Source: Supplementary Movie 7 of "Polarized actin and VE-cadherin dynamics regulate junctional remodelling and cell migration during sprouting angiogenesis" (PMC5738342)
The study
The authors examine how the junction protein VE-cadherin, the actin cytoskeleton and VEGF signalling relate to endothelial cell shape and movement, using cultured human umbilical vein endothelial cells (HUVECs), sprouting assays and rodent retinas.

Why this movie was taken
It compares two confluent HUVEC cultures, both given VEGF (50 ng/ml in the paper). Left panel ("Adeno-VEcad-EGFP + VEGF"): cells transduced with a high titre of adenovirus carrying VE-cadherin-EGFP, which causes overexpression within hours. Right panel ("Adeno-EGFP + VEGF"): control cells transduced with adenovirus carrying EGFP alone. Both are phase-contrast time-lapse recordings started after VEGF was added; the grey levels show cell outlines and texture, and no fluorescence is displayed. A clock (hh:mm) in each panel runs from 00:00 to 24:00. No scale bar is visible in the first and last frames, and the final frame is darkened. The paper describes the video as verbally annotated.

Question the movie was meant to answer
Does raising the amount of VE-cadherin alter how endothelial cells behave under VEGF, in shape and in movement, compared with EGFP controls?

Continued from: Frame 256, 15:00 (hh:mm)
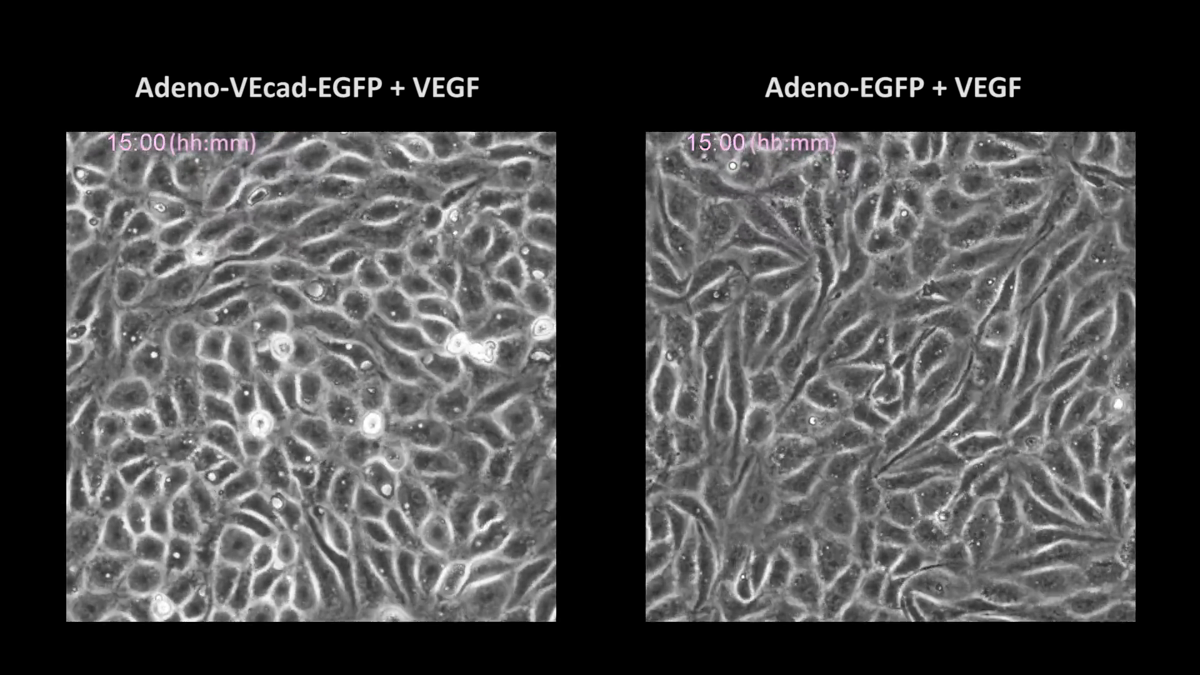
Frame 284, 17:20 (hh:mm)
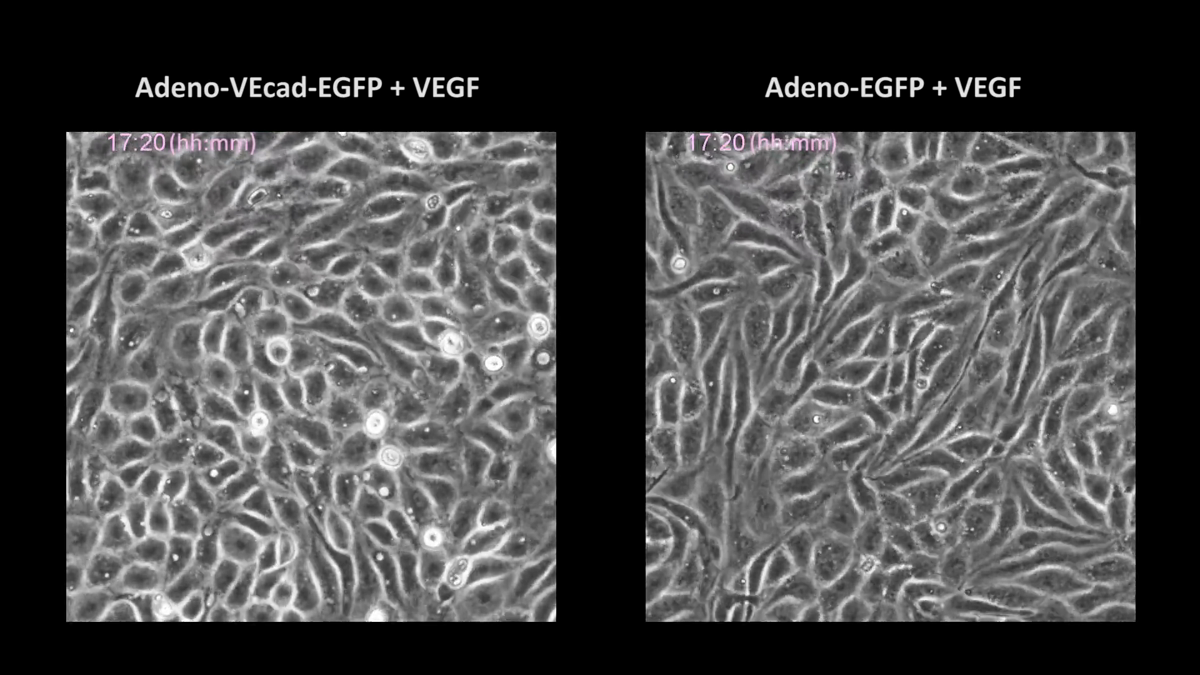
The VE-cadherin cells hold their packing while another cell rounds up within it. In the lower right, a polygonal cell develops a bright rim by 15:40, is fully round by 16:10 and tightens to a small bright body by 17:20 without visibly dividing, while its neighbours stay closely packed around it. Over an hour of rounding without division suggests stress, detachment or a stalled mitosis, and retained junctions probably help the layer stay closed. The pair at right comes apart from about 15:30, its blebbed half condensing into a compact oval by 16:30 and moving away, which supports death or detachment. The mid-sheet clear body largely disappears by 16:10, which suggests a bleb or remnant. The dimmed cell below and to the right of centre regains a distinct ring, so its flattening was temporary.

The EGFP controls exchange shape and alignment more freely. The curled central cell gives way to parallel slender cells, the lower-left loop opens, and the central stream becomes more continuous toward the upper right. Junction remodelling probably lets elongating cells align there, although broader polygonal cells persist elsewhere. A small round body over the upper-left cells is present only at 17:20 and leaves them unchanged, so it is probably floating.

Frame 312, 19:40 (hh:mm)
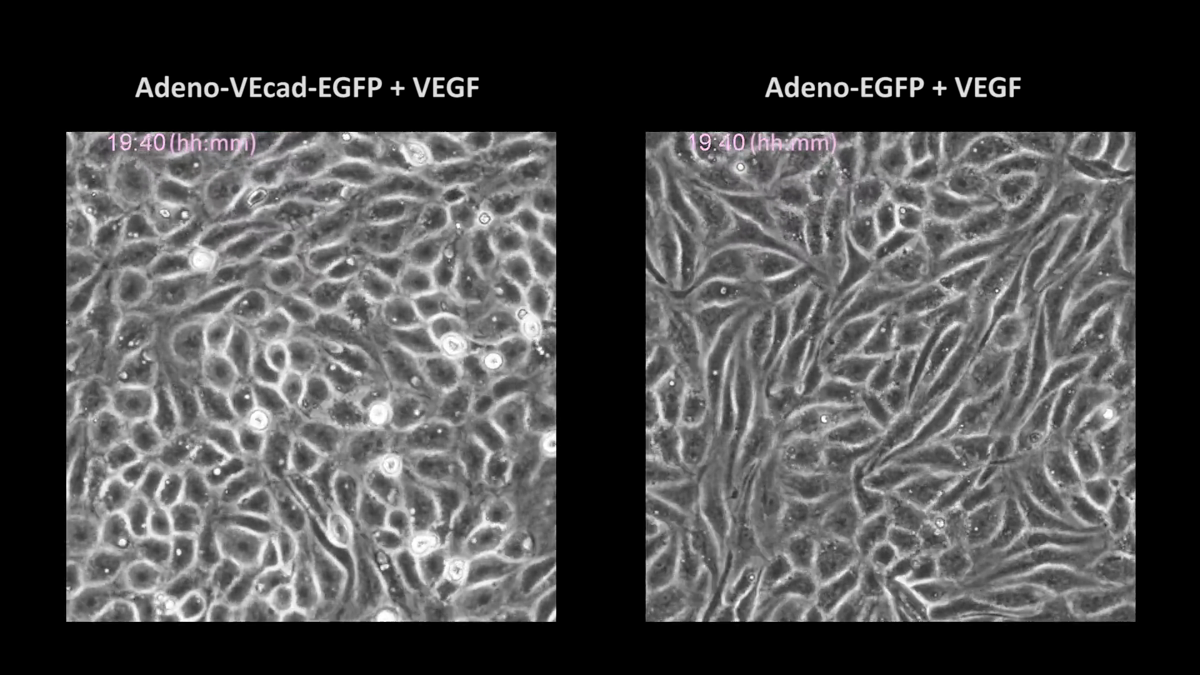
The VE-cadherin cells still change shape mainly in place. The bright, rounded cell near the centre loses most of its halo by about 18:00 and stays as a flatter oval among its neighbours, so rounding can be reversible and need not mean death. The small, bright lower-right cell broadens from about 19:00 and is lobed by 19:10; blebbing or a delayed division are both possible. Another central cell turns granular and spiky by 18:30 without opening a gap, probably from stress and edge retraction. Surrounding polygons largely keep their packing, although the lower fan loses some of its narrow, parallel cells.

The EGFP controls extend their shared alignment while slowing down: they now move only about a third farther than the VE-cadherin cells. Short, parallel central cells merge into a longer oblique stream, the lower-left loop unwinds into slender cells, and others converge on a point at upper left. Continuing junction turnover probably permits this sliding, and cells packed into streams may have fewer new directions to move in. The compact top cluster persists, so even permissive junctions do not make every neighbourhood fluid.

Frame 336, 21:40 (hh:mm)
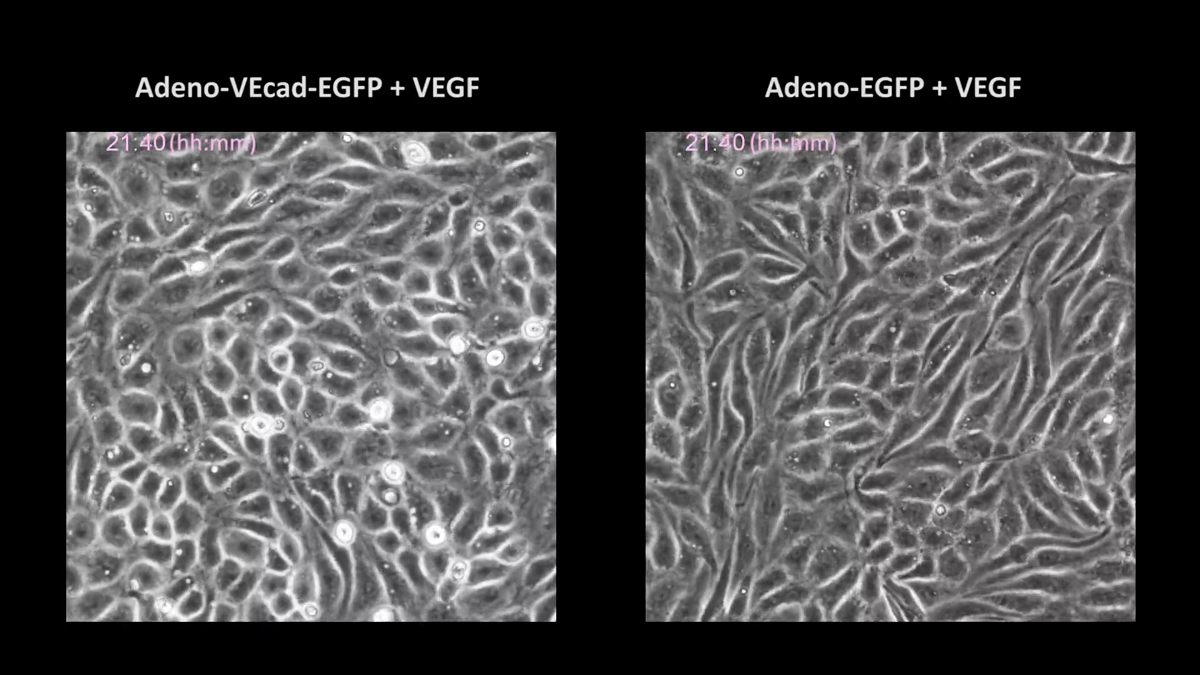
The VE-cadherin cells again round up and shrink in place while the surrounding sheet stays closed. In the lower fan, an oval cell at the end of a slender one pulls in between 20:00 and 20:40 and remains a small, bright sphere. The lobed lower-right cell also becomes one compact sphere by about 20:20 and stays single, so its lobes were probably blebs and delayed division now looks unlikely. Another rounded cell near the centre gains small bodies on both sides by 21:00, also suggesting blebbing. Around these cells, most polygons keep their neighbours, as expected if strong contacts limit exchange; adenoviral stress could still cause the rounding.

The EGFP controls hold and locally redirect their alignment. More slender cells converge on the upper-left point, cells at the lower margin and lower right stay drawn into fans, and parts of the central oblique stream broaden into leaf-shaped cells. The compact top cluster stays polygonal and keeps much the same members, so it remains the exception to the elongation around it. Elongation in these cells seems to reflect shifting local tension and junction turnover.

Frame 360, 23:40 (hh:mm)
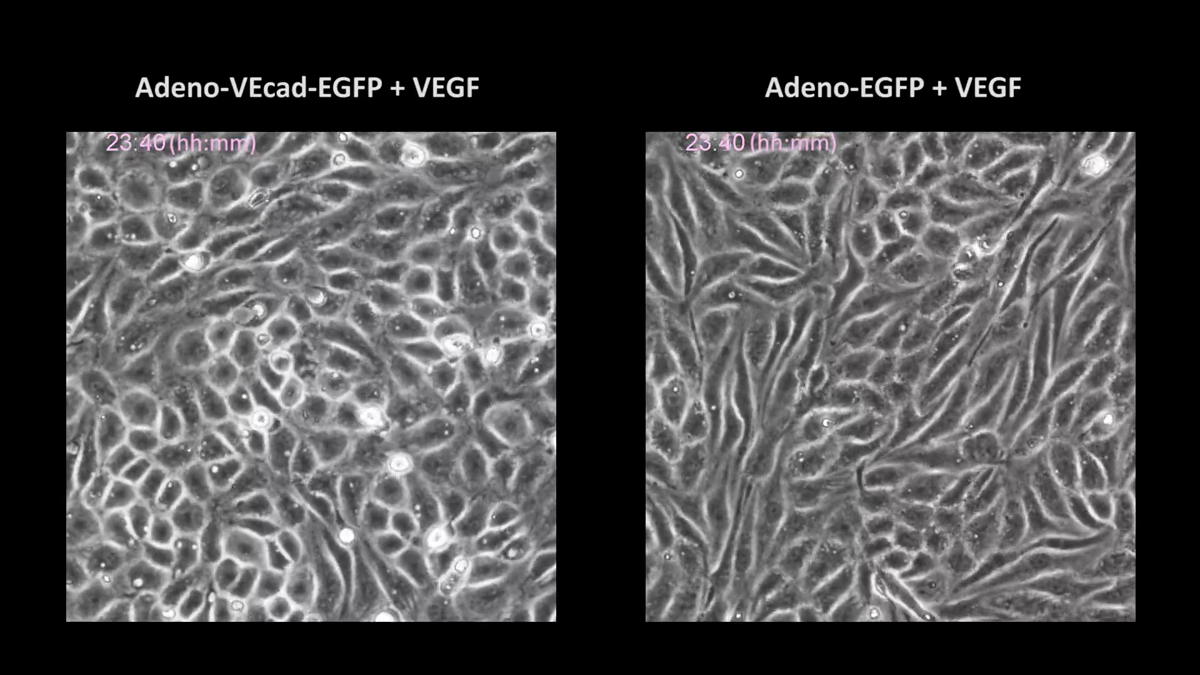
The VE-cadherin cells end the day much as they have spent it, with neighbours kept and change confined to single rounded or blebbing cells. The sphere at the head of the lower fan loses its halo and tightens to a small bright bead by 23:20; after about three hours of rounding, a dying cell is likely, though a stalled division is possible. The sheet stays closed around it. A rounded cell just above it stretches at 23:20 and is compact again by 23:40, while another near the centre becomes irregular, probably blebbing. Polygons at lower left barely exchange places, consistent with strong adhesion limiting neighbour exchange.

The EGFP controls still realign. A round cell within the right-hand stream loses its crisp outline after 23:00 as slender cells lengthen beside it, and the upper-left cells lengthen. At upper right a long, slender cell abruptly pulls in at 22:10 and stays bright and rounded, so rounding is not unique to VE-cadherin, only far more frequent there. Near the upper centre, one slender cell is crossed by a thin bright line at 23:30 and by 23:40 has become two short bright halves, which looks like a cell dividing. The top cluster remains partly polygonal.

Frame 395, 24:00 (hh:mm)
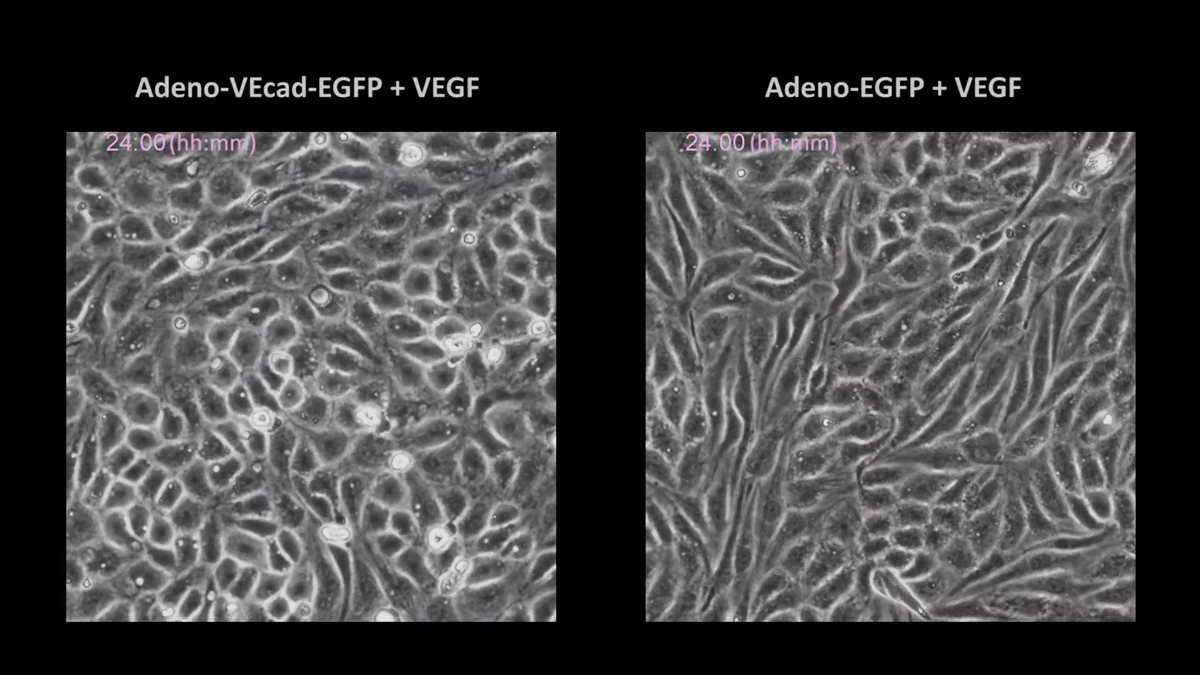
The VE-cadherin cells finish as a closed, mostly polygonal sheet, while the EGFP controls finish largely as aligned spindles with polygonal pockets. Both received VEGF, so the contrast fits excess VE-cadherin stabilising junctions and limiting elongation and neighbour exchange, although density and viral stress remain possible contributors.

In the final 20 minutes most VE-cadherin polygons keep their places. At the head of the lower fan, a larger, two-lobed body occupies the place of the small bead at 23:50. A rounded cell that suddenly blebs is likely, but late division is possible, as is a drifting floating cell, though the unchanged position makes that less likely. The irregular body near the centre disappears without leaving a gap.

Among the controls, the two bright halves near the upper centre become two compact, dark cells lying end to end within the outline of the former slender cell, separated by a new bright border. Division is the likeliest reading, with both daughters staying in the layer, although no chromosomes were imaged. The slender streams barely change, so their realignment takes hours, as expected for gradual junction turnover.

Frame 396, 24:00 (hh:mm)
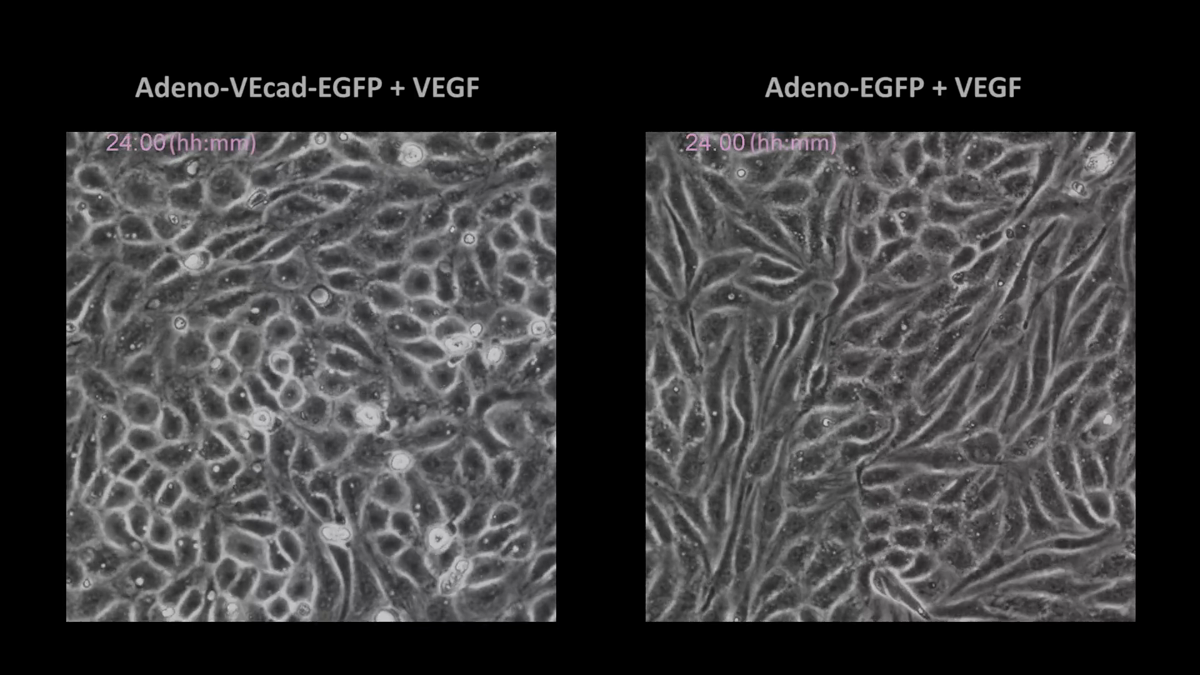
Neither endothelial sheet changes here: the clock stays at 24:00 and every cell keeps its outline and neighbours, so no biological time has passed. The slight dimming is a fade-out of the movie and does not mean that borders or rounded cells lost contrast. The two-lobed body at the head of the VE-cadherin sheet's lower fan is also unchanged, so blebbing, late division and a drifting floating cell remain unresolved.

The end state therefore stands as described: VE-cadherin cells mostly polygonal with scattered rounded cells, and EGFP controls largely in aligned streams with polygonal pockets. The day of recording supports less elongation, less movement and less neighbour exchange when VE-cadherin is in excess, probably because high junctional VE-cadherin suppresses the junction-based lamellipodia that remodel contacts. Phase contrast shows neither junction turnover nor actin, and with one field per condition and no culture without VEGF, the mechanism and its dependence on VEGF remain inferences.

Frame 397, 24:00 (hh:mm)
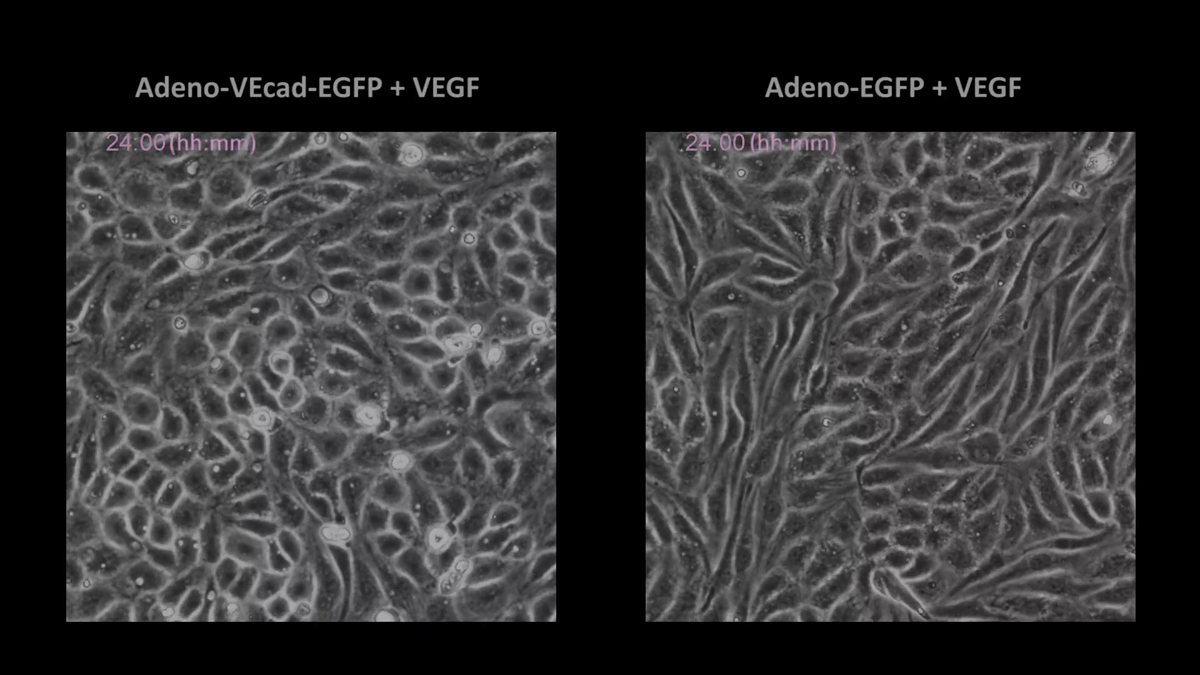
Neither endothelial sheet has changed: the clock still reads 24:00, and the VE-cadherin polygons, their rounded cells and the controls' slender streams all keep the same outlines and neighbours. The further dimming belongs to the movie's fade-out, so it says nothing about cell borders, thickness or viability.

Because this is the same moment held on screen, the stillness cannot count as evidence that VE-cadherin stabilises packing; that case rests on the preceding hours, when polygons kept their neighbours while control cells repeatedly realigned. Nor can it settle whether the two-lobed body at the head of the lower fan is a blebbing, dividing or floating cell. The earlier conclusion stands unchanged: excess VE-cadherin goes with less elongation and less neighbour exchange, probably through more stable junctions, with starting density and viral stress still possible contributors.

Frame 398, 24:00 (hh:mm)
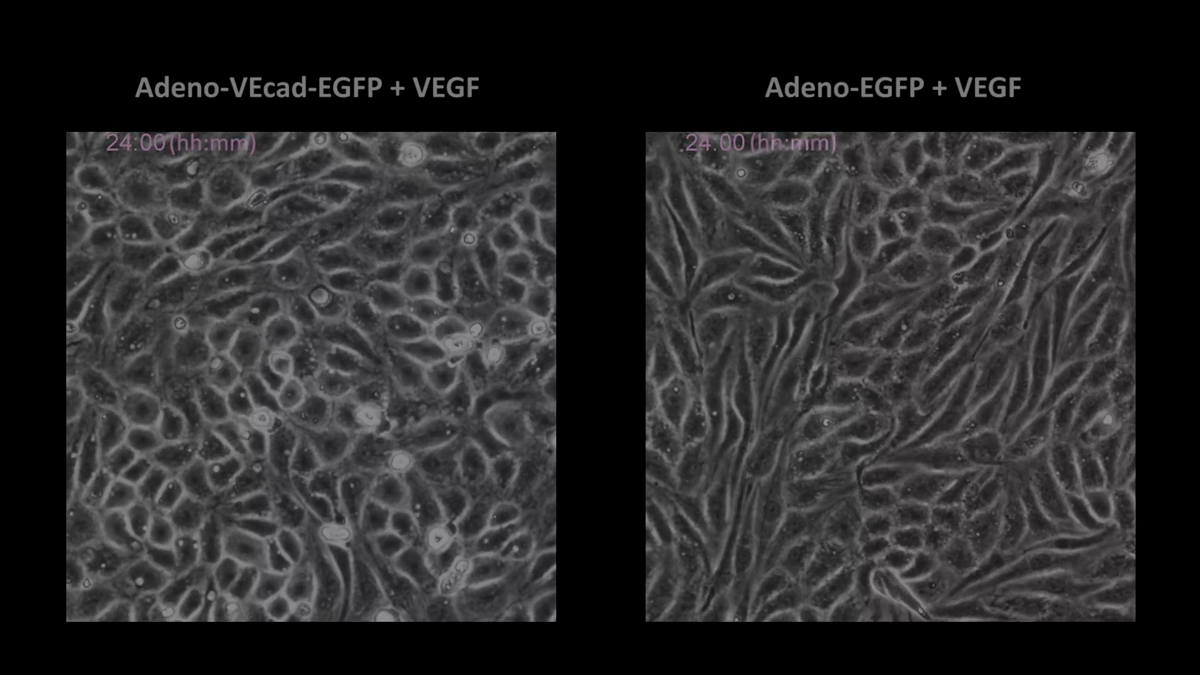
The endothelial cells did nothing new here: the clock is still at 24:00, and the VE-cadherin polygons, the rounded cells among them and the control streams keep identical outlines and neighbours. Only the fade-out has deepened, so the weaker halos do not mean that cells are flattening, dying or loosening their borders.

With no biological time elapsed, this adds no evidence for or against junction stabilisation, and the two-lobed body at the head of the lower fan stays unexplained. The held endpoint does show that neither sheet is uniform: some VE-cadherin cells remain elongated, in the upper part and in the lower fan, and the controls keep polygonal pockets. Excess VE-cadherin therefore seems to shift the balance toward compact, neighbour-keeping cells without imposing one shape, probably because local tension, density and possibly uneven transgene expression still matter.

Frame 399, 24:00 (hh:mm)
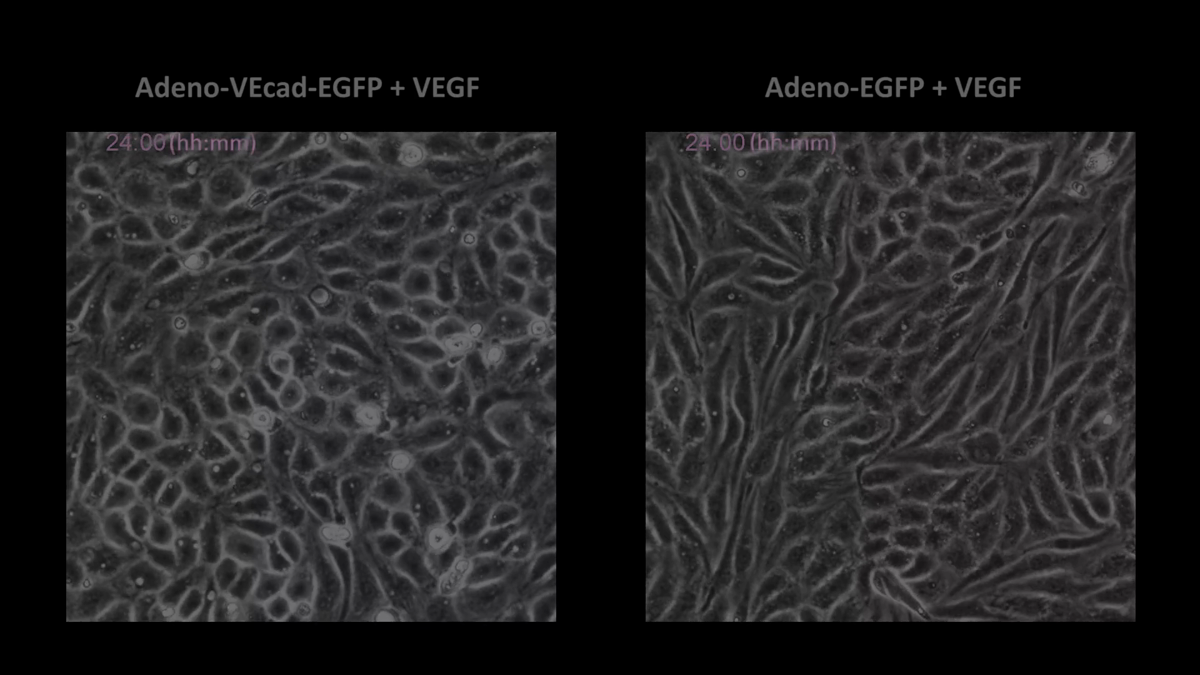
Neither endothelial sheet changed: the clock remains at 24:00, and the VE-cadherin polygons, the rounded cells among them and the control streams keep the same outlines and neighbours. The fade-out has only deepened, so the dimmer halos say nothing about cell height, adhesion or survival.

The held endpoint therefore adds no evidence on junction stability, and the two-lobed body at the head of the lower fan stays unresolved. What the movie supports still comes from the preceding 24 hours: under VEGF, cells with excess VE-cadherin mostly stayed compact and kept their neighbours, even while single cells rounded up and small gaps resealed, whereas EGFP controls elongated and realigned repeatedly. More stable junctions probably account for this, but junction turnover was not imaged, and starting packing and viral stress remain possible contributors.

